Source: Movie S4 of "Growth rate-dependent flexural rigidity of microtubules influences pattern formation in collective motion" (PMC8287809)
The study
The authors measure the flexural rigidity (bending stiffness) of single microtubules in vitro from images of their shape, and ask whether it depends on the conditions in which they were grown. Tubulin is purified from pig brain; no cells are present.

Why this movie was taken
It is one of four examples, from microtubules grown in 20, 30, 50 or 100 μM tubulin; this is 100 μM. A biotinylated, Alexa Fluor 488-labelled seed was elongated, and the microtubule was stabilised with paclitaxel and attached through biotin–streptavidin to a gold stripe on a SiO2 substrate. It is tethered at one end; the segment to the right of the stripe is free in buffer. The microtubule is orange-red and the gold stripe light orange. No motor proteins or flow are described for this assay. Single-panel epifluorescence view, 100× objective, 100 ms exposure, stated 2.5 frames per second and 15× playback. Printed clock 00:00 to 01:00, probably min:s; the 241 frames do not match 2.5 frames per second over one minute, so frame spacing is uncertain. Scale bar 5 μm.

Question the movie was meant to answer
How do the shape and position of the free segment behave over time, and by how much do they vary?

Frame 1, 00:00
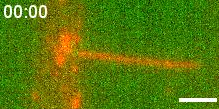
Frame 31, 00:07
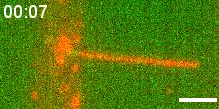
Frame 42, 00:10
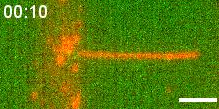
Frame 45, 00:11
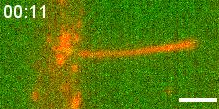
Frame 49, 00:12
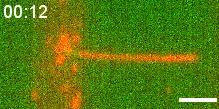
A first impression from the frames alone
The shaft keeps a preferred bow of one sense, suggesting built-in curvature. Seen: the shaft is straight or bowed to the same side in nearly all sampled frames (14, 62, 69, 90, 147, 186, 241). My notes give the same sense in about 86% of frames, with a mean bow near 0.2 µm and only 15 of 241 reversals beyond 0.1 µm. Established: thermal bending of an intrinsically straight, symmetric clamped rod should average to no bow. Inference: the lattice probably carries a fixed curvature from defects, a protofilament-number change or uneven taxol occupancy. That fits the study's question of whether growth conditions leave a mechanical imprint. The persistence of the sign also argues against free rolling of a curved shaft within a minute.

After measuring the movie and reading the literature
A tethered microtubule keeps a slight one-sided bow
While this microtubule waves in the buffer from one anchored end, its shape averages to a slight one-sided curve rather than a straight line; two of the paper's three other example filaments also keep a bend and one does not, and whether the bend is built into the filament was not tested.

A microtubule anchored at one end should, if straight and free of load, bend equally often each way. This one does not. Tracked in all 241 frames, the free shaft has a mean bow of 0.18 µm, concave up on screen, with a corrected error of about 0.02 µm; about 206 of 241 frames share that sense and only 8–10 reverse by more than 0.1 µm. The first reader's numbers hold, apart from fewer reversals.

Whether the bow is built in is not tested. That needs the same filament released, re-attached or rolled, which no movie shows. The available substitute, the distribution of curvature along the shaft, is undecided: uniform curvature and a tip load fit the mean shape equally, and two ways of measuring the profile disagree.

The usual artefacts do not explain the bow. Straight synthetic rods in the same background average to zero, flipping the images flips the sign, stripe debris is nearly still, and sharper frames show the bow more clearly. Simulated straight clamped rods with the same bow variability never produced such a mean in 4,000 runs. The paper's softer average stiffness did so in under 1%, and about 10% with much higher drag, but with too large a bow variance.

Of three other movies, two show a persistent bow. The 20 µM filament bows the same way and the 30 µM filament the opposite way, each in 241 of 241 frames. The 50 µM filament is almost straight and may drift. The 30 µM bend lies in the outer half, with opposite sign near the base, which a uniform side load on a clamped straight rod cannot give. The 20 µM bend weakens towards the tip and fits a tip load slightly better, which favours a load. Filament-specific rest curvature remains the simplest account, about 65%. A slow flow (unlikely in a sealed chamber) or a constraint at the hinge-like base is possible.

The causes proposed, defects, protofilament number or uneven taxol, are untested. The link with growth conditions is not supported: absolute curvature is 0.027, 0.045, 0.002 and 0.007 per µm at 20, 30, 50 and 100 µM, one filament each.

The paper does not report this in the text, tables or main figures I read. It assumes mode amplitudes average to zero and derives stiffness from their variance, so its stiffness conclusion is not obviously affected. One bowed image appears in Fig. 1B without comment; Fig. S2 could not be opened. As I recall, older fluctuation studies allowed for intrinsic shape, but I could not open them. I judge this real, modest, and a new case of a known kind.

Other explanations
1. Weak steady load (slow flow, thermal convection, surface contact): about 20%. For: on my estimate a flow of about 0.25 µm/s would bend so soft a filament this much; S1's profile and one of two profile measures here fall towards the tip. Against: sealed chamber; bows of opposite sense or absent in other movies (different fields, so weak); S2's outer-half bend and sign change do not fit.
2. Constraint at the stripe edge (two contacts, seed–shaft kink, height step): about 10%. For: the base is a soft, slow hinge (angle SD 3.4°). Against: the bow remains without the first 2 µm, and a kink confined to the base fits worse (30.5 nm).
3. Too few independent thermal samples: about 3%. Against: nulls; the high-drag case in a check needs excess bow variance.
4. Tracking, compression or optics: about 2%. Against: synthetic and flip tests. Optical distortion was not measured directly, but bows of opposite sense argue against it.

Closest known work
Nearest opened: PMC8287809 (source): same movies; bending stiffness from mode variance, zero mean assumed. What is left as new is only the measured mean shape of its four example filaments.
PMC6053307 (passages opened): optical-trap bending of single microtubules; the intrinsic-curvature search gave only a list of thermal-fluctuation studies (Gittes 1993, Janson and Dogterom 2004, Brangwynne 2007), no rest-shape result.
PMC10505170 (passages opened): taxol expands lattices by isotype; sinuous paths of gliding mosaic microtubules; related to uneven taxol effects, but motor-driven.
PMC10022682 (passages opened): review of kinesin-induced lattice changes; no rest curvature of free microtubules in the passages returned.
PMC3989245 (passages opened): filament-bending software; no intrinsic-shape result in the passage returned.
PMC8866476 (opened): path and filament persistence length; no match on curvature terms.
PMC8713758 (abstract only): stabilising agents that change protofilament number create lattice defects; a possible cause only.
PMC5937683 (Peet 2018) could not be opened.
From memory only, untested: Gittes 1993 and later fluctuation studies treat a non-zero mean mode amplitude as the filament's intrinsic shape. That is probably the closest precedent.

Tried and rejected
Five-segment local curvature was spoiled by missing columns and end effects (S1's last segment even reverses sign) and is not used. A rigid-clamp null at the paper's mean stiffness gave too much bow variance, so a matched null was run. Half-shaft fits meant to separate load from rest curvature disagree with the cubic fit in this movie, so the profile is left undecided. A steady growth-rate trend in rest curvature was not seen. The first sharp/blurred split failed (NaN) and was redone in a check. Frame interval is uncertain (241 frames on a 60 s clock, stated 2.5 per second); the simulations use 0.25 s.

